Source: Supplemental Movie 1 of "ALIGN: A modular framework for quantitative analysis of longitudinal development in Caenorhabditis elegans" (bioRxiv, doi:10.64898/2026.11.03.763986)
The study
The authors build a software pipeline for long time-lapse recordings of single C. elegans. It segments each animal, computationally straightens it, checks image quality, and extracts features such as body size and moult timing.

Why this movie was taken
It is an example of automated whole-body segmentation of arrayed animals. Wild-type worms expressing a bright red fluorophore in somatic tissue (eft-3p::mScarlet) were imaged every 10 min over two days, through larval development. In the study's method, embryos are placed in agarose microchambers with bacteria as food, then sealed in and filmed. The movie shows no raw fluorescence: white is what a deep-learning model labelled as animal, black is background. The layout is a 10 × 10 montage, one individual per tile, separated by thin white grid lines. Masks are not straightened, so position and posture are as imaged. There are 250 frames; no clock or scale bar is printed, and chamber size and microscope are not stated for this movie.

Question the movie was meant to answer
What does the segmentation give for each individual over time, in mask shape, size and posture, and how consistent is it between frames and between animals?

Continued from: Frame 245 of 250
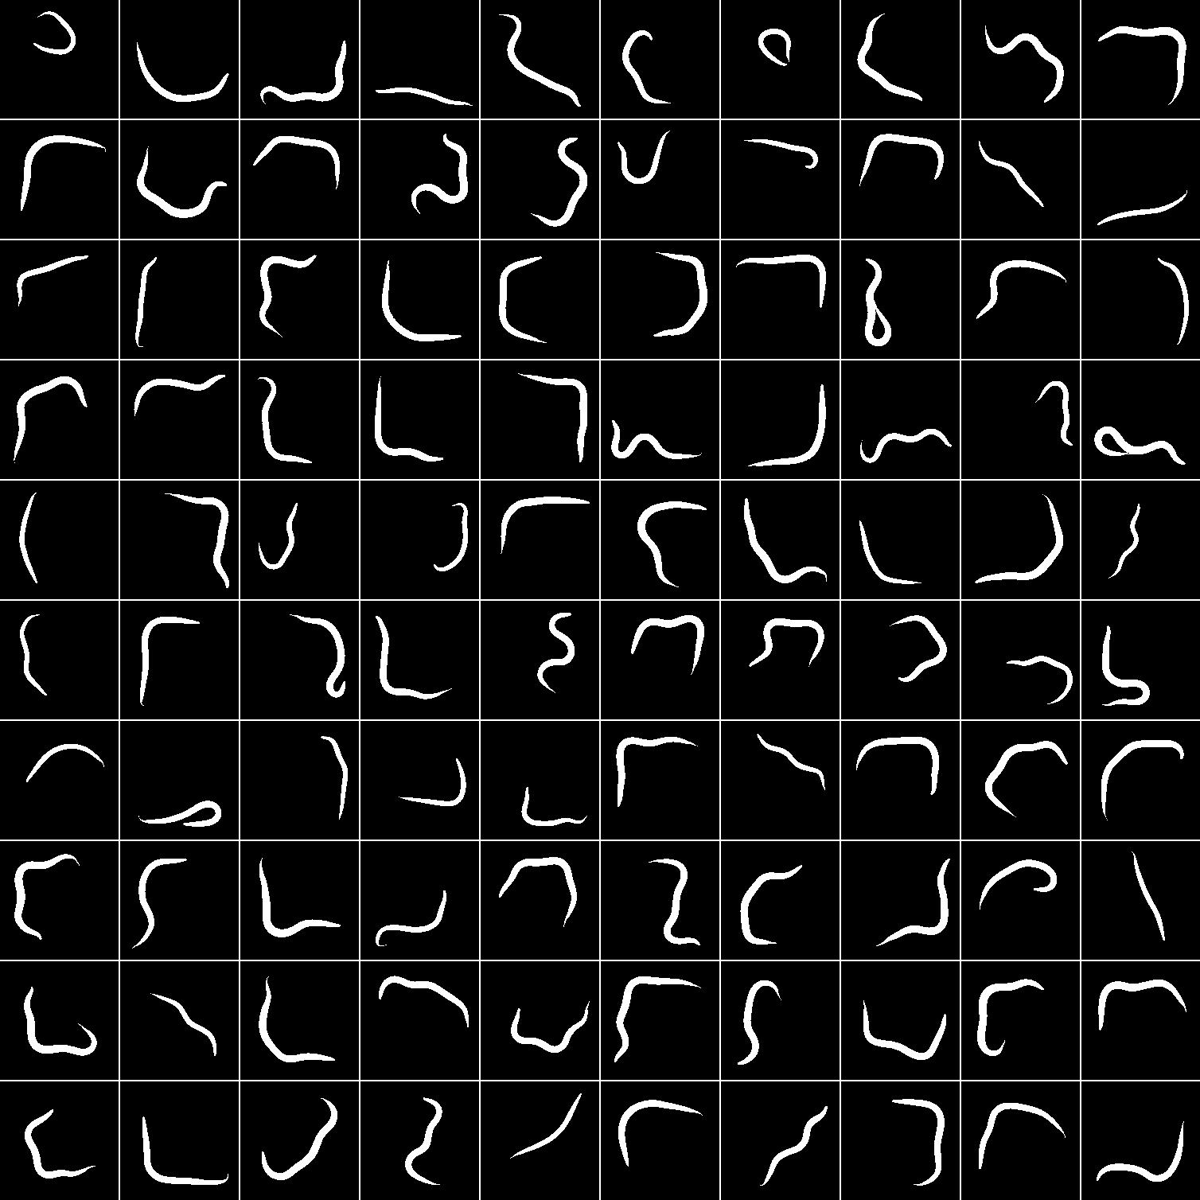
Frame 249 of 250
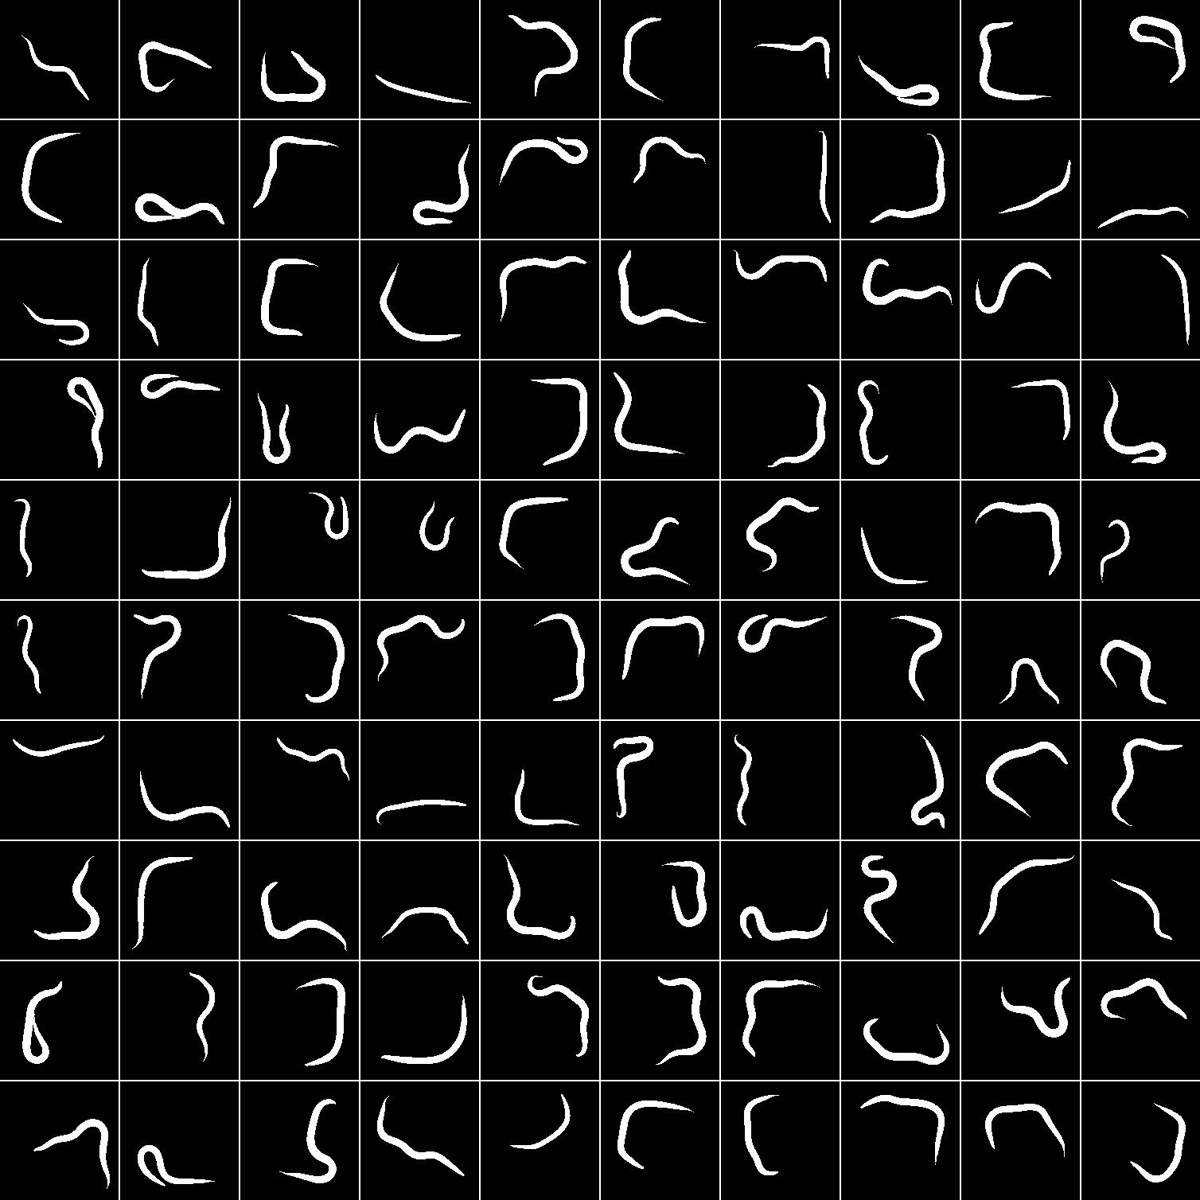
Most worms are moving again over these 40 minutes, to about 41.3 h, and only about a fifth of the stout ones are still stalled in growth, so the moult to adulthood is probably ending for much of the population. The fourth animal of the third row and the seventh of the fourth hold their corners until about 41.2 h, at least 70 minutes in all, then begin to shift. Neither has resumed growth.

Two others reshape completely in that last step. The thin third of the seventh row had stopped growing and now enlarges as it moves, which fits waking from a moult. The eighth of the fourth row kept enlarging while it held its bend, which favours feeding in place. Their coincidence is probably chance, although a shared disturbance is possible.

The eighth animal of the fifth row keeps its bend throughout without growing. The sixth of the seventh row, now growing, holds a hooked fold for about 30 minutes. The sixth of the tenth row moved early.

Body area rises by about 4% overall. Thin worms are still about half the area of stout ones, so slow growth has left them roughly a moult behind. All 100 animals retain a mask.

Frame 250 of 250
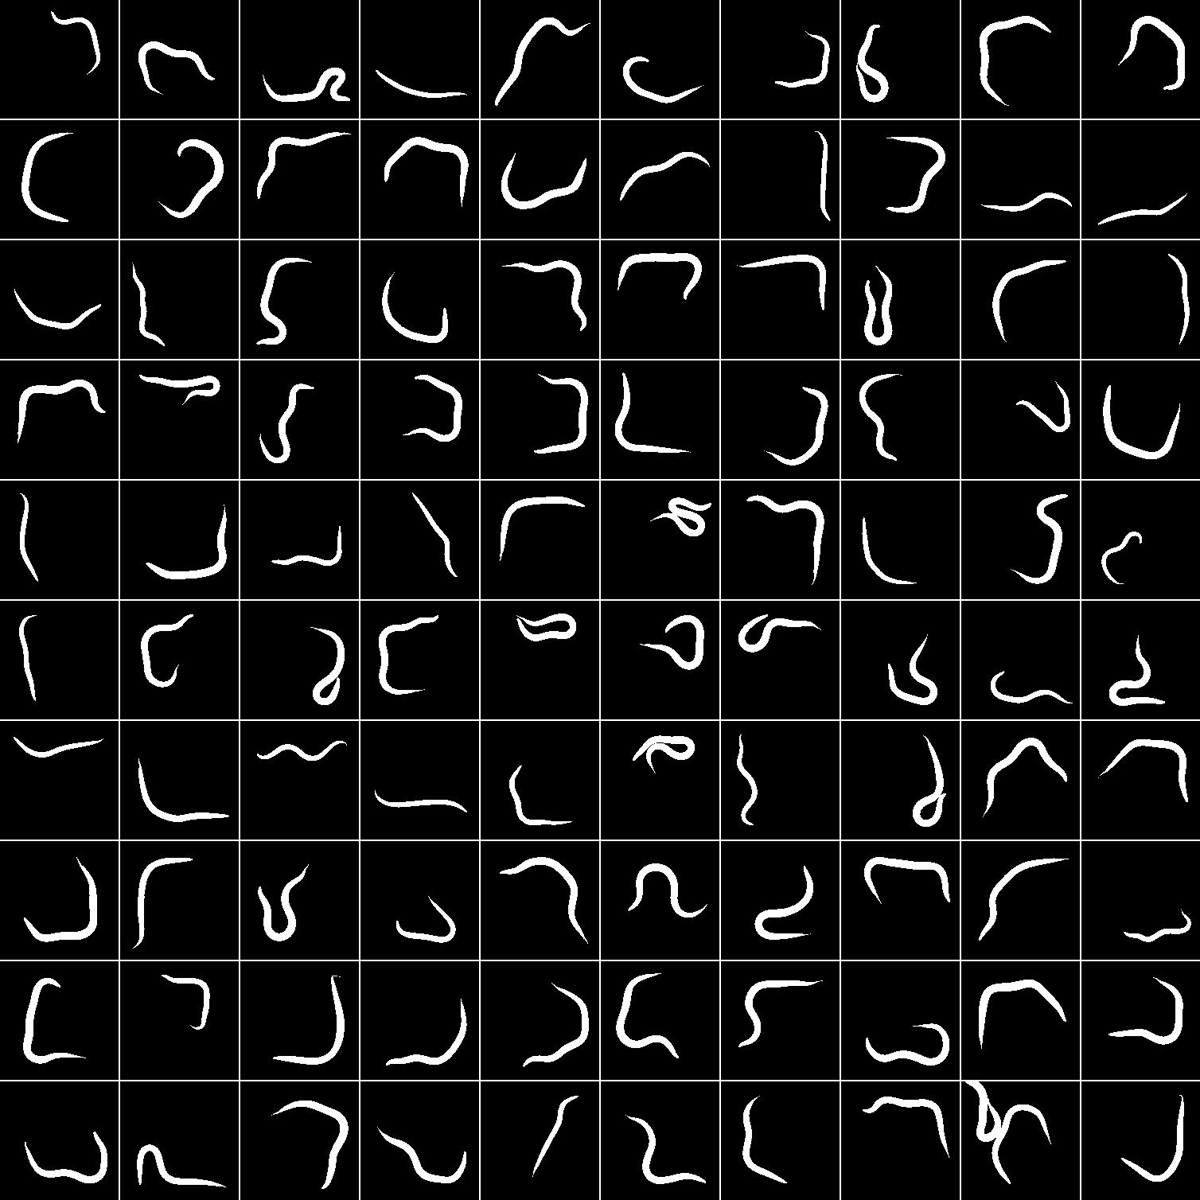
Most worms are still moving in this last 10 minutes, to about 41.5 h, and too little time has passed for growth to show. Their motor circuits can reshape the body quickly: the sixth animal of the fifth row goes from an open S to a tight fold, and the sixth of the seventh folds until body parts touch. Others stay quiet, including the first of the second row, the second of the eighth and the eighth of the fifth, with only slight flexing. None of these three has been enlarging lately, so lethargus is likelier than dwelling, though no pumping is recorded.

The ninth animal of the tenth row is new: its arched body now touches a second folded shape reaching the tile edge, and its mask area doubles. No worm could gain that much tissue in 10 minutes, so the mask probably includes another worm of similar size, perhaps one crossing between chambers, unless the model mislabelled something. Its measured size would be false.

Stout and thin animals still coexist, so two days of feeding have not erased the developmental spread.

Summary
Each larva turns bacterial food into tissue in steps, while its body-wall muscle drives crawling. Frame 1 shows mostly folded embryos and two hatched larvae. Nearly all hatched within about 5 h and the last by 6.2 h, unfolding length already built in the shell.

In about 70 of the 100 animals, body area then paused at roughly 12, 21, 27 and 37 h after hatching, each time restarting faster. These pauses probably mark the four moults, and their timing resembles that of larvae at 25 °C in similar chambers (PMC9170734). About 27 animals grew more slowly and paused near 15.5, 29 and 38 h, so they ended about one moult behind. The few others were intermediate. Stillness was hard to see at the first moult, clearer at the second and third, and strongest at the fourth, when many stout animals rested for about two hours. Stout animals ended roughly five times longer than at hatching and were probably turning adult.

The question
Segmentation gives each individual an outline that follows hatching, growth, moulting pauses and posture. Between frames it is steady: through 40.8 h, only one mask after hatching strayed more than 20% from that animal's own running median area. Frame 1 has 99 masks, missing an embryo found from frame 8 onwards. Area survives folding, whereas length and posture suffer where body parts touch. In frame 250 one tenth-row mask doubles in area, probably by including a second worm.

Between animals, area spread is about 11–13% from 10 to 21 h but 27% by 32 h, because the slow and fast groups diverge. Hatch time explains little of the final size.

Without raw fluorescence, boundary accuracy cannot be judged, and the masks show neither pumping nor cuticle. The 100 animals may also have been selected.

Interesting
1. About a quarter of wild-type animals split into a slow group (frame 193). It hatched at the same median time and was slower already in L1, and its second stage lasted about 13.5 h instead of 8.5 h. Of the four latest hatchers, only one is slow. Less food in some chambers, or an L2d-like (pre-dauer) second stage, could explain this. The split is well supported, the cause is not. Test: image food and an L2d marker such as *ets-10p::gfp* (PMC11536051).

2. The long rests of large animals (frame 233) coincide with the fourth growth pause. In 47 animals with a clear pause, poses were nearly unchanged in about 78% of steps around it, against 17% some 3–5 h earlier. Lethargus before adulthood is therefore likely, though right-angle poses may owe something to the corners. Moderate to high confidence. Test: record pharyngeal pumping and *mlt-10p::GFP*.

3. Closed loops look commoner among stout animals in the last frame (7 of 69) than around frame 233 (about 2 of 69). Activity after the moult, food depletion, confinement or a disturbance could contribute, but chance is possible. Low confidence. Test: score folding against time since each moult, food and chamber size.

